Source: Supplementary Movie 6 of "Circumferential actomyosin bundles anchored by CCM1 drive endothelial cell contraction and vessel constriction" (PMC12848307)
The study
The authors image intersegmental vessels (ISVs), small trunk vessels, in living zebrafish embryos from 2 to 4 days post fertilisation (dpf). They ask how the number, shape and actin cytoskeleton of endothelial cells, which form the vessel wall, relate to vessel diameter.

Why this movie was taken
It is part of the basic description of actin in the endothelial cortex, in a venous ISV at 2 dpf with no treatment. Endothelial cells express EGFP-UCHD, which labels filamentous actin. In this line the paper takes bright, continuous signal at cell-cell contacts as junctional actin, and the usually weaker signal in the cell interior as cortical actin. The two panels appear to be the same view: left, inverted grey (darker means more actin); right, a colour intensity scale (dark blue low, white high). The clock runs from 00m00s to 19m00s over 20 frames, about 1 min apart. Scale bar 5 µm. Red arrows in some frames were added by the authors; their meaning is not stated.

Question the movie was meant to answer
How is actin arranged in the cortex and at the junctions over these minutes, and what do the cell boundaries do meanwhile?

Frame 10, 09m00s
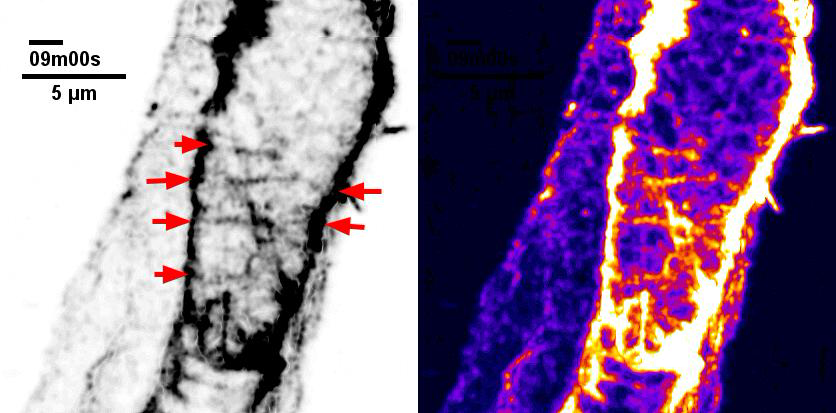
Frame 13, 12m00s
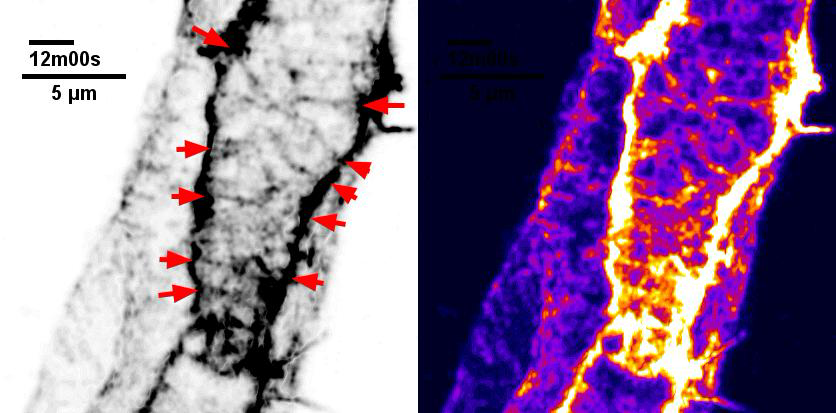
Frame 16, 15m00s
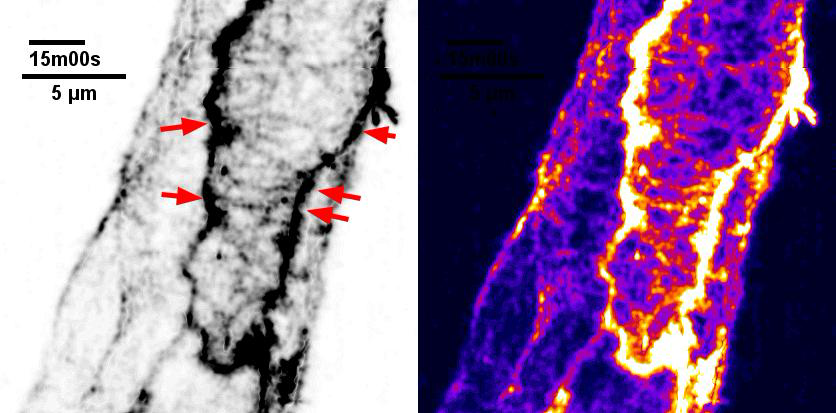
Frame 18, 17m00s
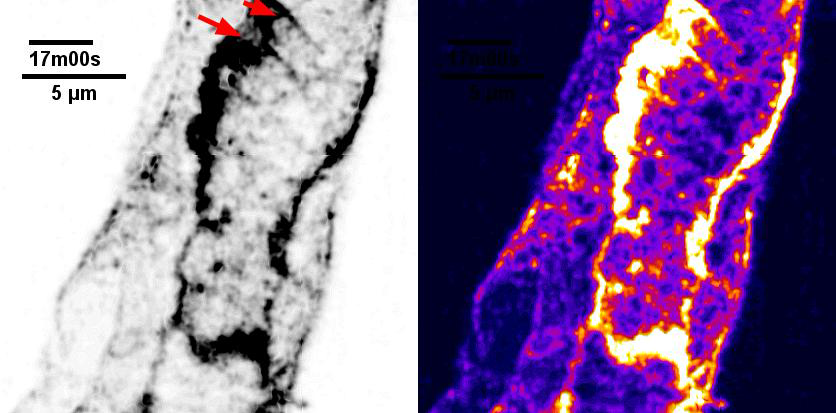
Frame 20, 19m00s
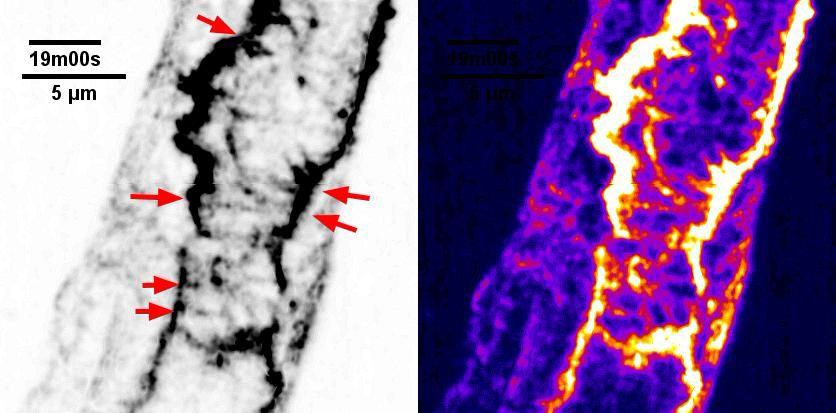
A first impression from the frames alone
Two actin sheets at the same border segment, each associated with a separate lengthwise strand inside the junction. Seen: at 07m (frame 8) a dense sheet enters the cell, and a beaded lengthwise strand continues the line of its inner edge, parallel to the junction. At 18m (frame 19) a larger sheet appears on the same border; by 19m (frame 20) it has collapsed to a serrated junction and a lengthwise strand lies just inside. Strands with this orientation are rare elsewhere in the cell, where ordered filaments are mostly transverse. Established: junction-based lamellipodia can form a new adhesion line at the front of an overlap while the old one persists, giving a transient double junction. Inference: each strand may be the front of a membrane overlap, so this border may be a repeat site of overlap-driven junction movement in an already lumenised venous ISV. The 11 min interval is a single repeat and not evidence of a rhythm.

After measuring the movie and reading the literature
Actin sheets and side strands at a border
In one zebrafish trunk vein, a border between two vessel-wall cells thickened into an actin sheet in two episodes, and in one of the two a lengthwise actin strand then lay where the sheet's edge had been, as expected for a known overlap protrusion; whether the strand is an overlap edge was not tested.

What cannot be tested comes first. There is no adhesion marker, no label for which cell makes the sheet and no fast sampling, so membrane overlap and a second junction line remain inference. The one test available, whether strands coincide with sheets, was not significant: 3 of 8 strand frames at a low contrast cut-off (P 0.61), 2 of 2 at the highest (P 0.11).

What is seen is two episodes of thickening at one side border of one cell. Wide junctional actin rises from 1.4 to 4.3 µm2 at frame 8, stays raised to frame 11, falls to about 0.7 at frames 14-16 and reaches 9.7 at frame 19. On the grey panel with a lower cut the second episode is just as clear, but the first barely exceeds a spiky node at frame 2. The episodes overlap in place without coinciding, and last minutes. A scan seam does not make their edges.

Two strands are also seen, and they differ. At 19m a 3.1 µm strand lies 0.3-0.5 µm from the 18m sheet's inner edge, as if the front outlived the sheet, although signal on that line was already raised at 15-16m. At 07m the strand is in line with the sheet's edge but 2.7 µm below it, with no sheet at its level a minute before. So the proposed pairing holds in 1 of 2.

Lengthwise strands are not rare: 39 against 63 transverse, in 17 of 20 frames. In Movie 7 a 4.6 µm strand beside a junction lasts three frames; wide actin nodes lie near its ends, so it is not sheet-free as I first thought, yet similar wide actin is present in most other frames, with no strand noticed in those viewed. Movie 8 has lengthwise lines too. None of three comparable movies shows a strand left at a former sheet edge.

The nearest paper opened describes junction-based lamellipodia in this reporter line, recurring at one site, including 2 dpf dorsal aorta, with a double junction when the front matures. Small lateral ones are known in culture. What is left as new is the setting: a side border in a venous ISV, directed around the circumference. Crumpling by circumferential bundles, ordinary longitudinal bundles (Supplementary Fig. 4c) and unresolved membranes remain open.

Fig. 4d prints the later sheet and draws a serrated border without discussing it; the authors say junctions were not studied.

Sheets: confirmed, the first weaker. Strands: confirmed singly. Link: suggestive once. VE-cadherin or ZO1 with mosaic labels at 10-15 s would settle it.

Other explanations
1. Ordinary longitudinal cortical bundles near the border: about 50% for S8, 30% for S20. For: longitudinal actin is a normal pattern in 2 dpf vISVs (Fig. 4a,b) and Supplementary Fig. 4c shows it in 6 movies; 39 lengthwise segments here; coincidence with sheets not significant. Against: S20 lies within 0.5 µm of the earlier sheet edge.
2. Contractile crumpling: circumferential bundles buckle the side junction and the strand is a fold or detached cable; about 20%. For: border drawn serrated at 19 min and inward deformation linked to bundles; Movie 7's strand lies between thick junction nodes and among bundles. Against: crumpling alone does not readily give a solid sheet 2-3 µm wide.
3. Projection of apical, basal or neighbouring cortex: about 10%. Half-stacks are maximum-projected and apical/basal membranes cannot be separated.
4. Motion ghost or stitching: under 5%.

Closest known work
Nearest: PMC6119192 (opened), junction-based lamellipodia. Same: EGFP-UCHD line, minutes-long F-actin protrusions from persisting junctions, repeats at one site, a 2 dpf dorsal aorta example, junction movement in perfused vessels, and a new distal junction giving a double junction with two ZO1 lines. Differs: mostly dorsal longitudinal vessel, along the vessel axis, adhesion proteins imaged. Left as new: one side border in one venous ISV, sheet directed around the circumference, one strand at a former sheet edge. PMC5738342 (opened): JAIL in HUVEC and sprouts, including small ones at lateral junctions (poles about 3.5 times larger), forming VE-cadherin plaques; differs in system and size. PMC8918813 (opened): junctional F-actin in remodelling arterial and venous ISVs needs Wasb, and WASp depletion halves JAIL frequency in HUVECs; no sheet-and-strand event in the passages read. PMC11564304 (not opened; abstract): heg1/krit1 and oscillatory forces at dorsal longitudinal vessel interfaces.

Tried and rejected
Stitching or motion making the edges: rejected. Two isolated one-frame sheets: rejected. Lengthwise strands rare: rejected (a check failed on a library argument). S8 as remnant of a sheet seen a minute earlier: not supported. My own first claim that Movie 7's strand arose without any broad junction actin: withdrawn after measuring, since the junction has 4.4-5.2 µm2 of wide actin in frames 2-3, near the strand's ends. But Movie 7 also has 2-5 µm2 of wide actin in most frames from 5 to 25, with no strand noticed in the frames viewed, so wide junction actin does not predict strands. Rhythm: not testable with two episodes.

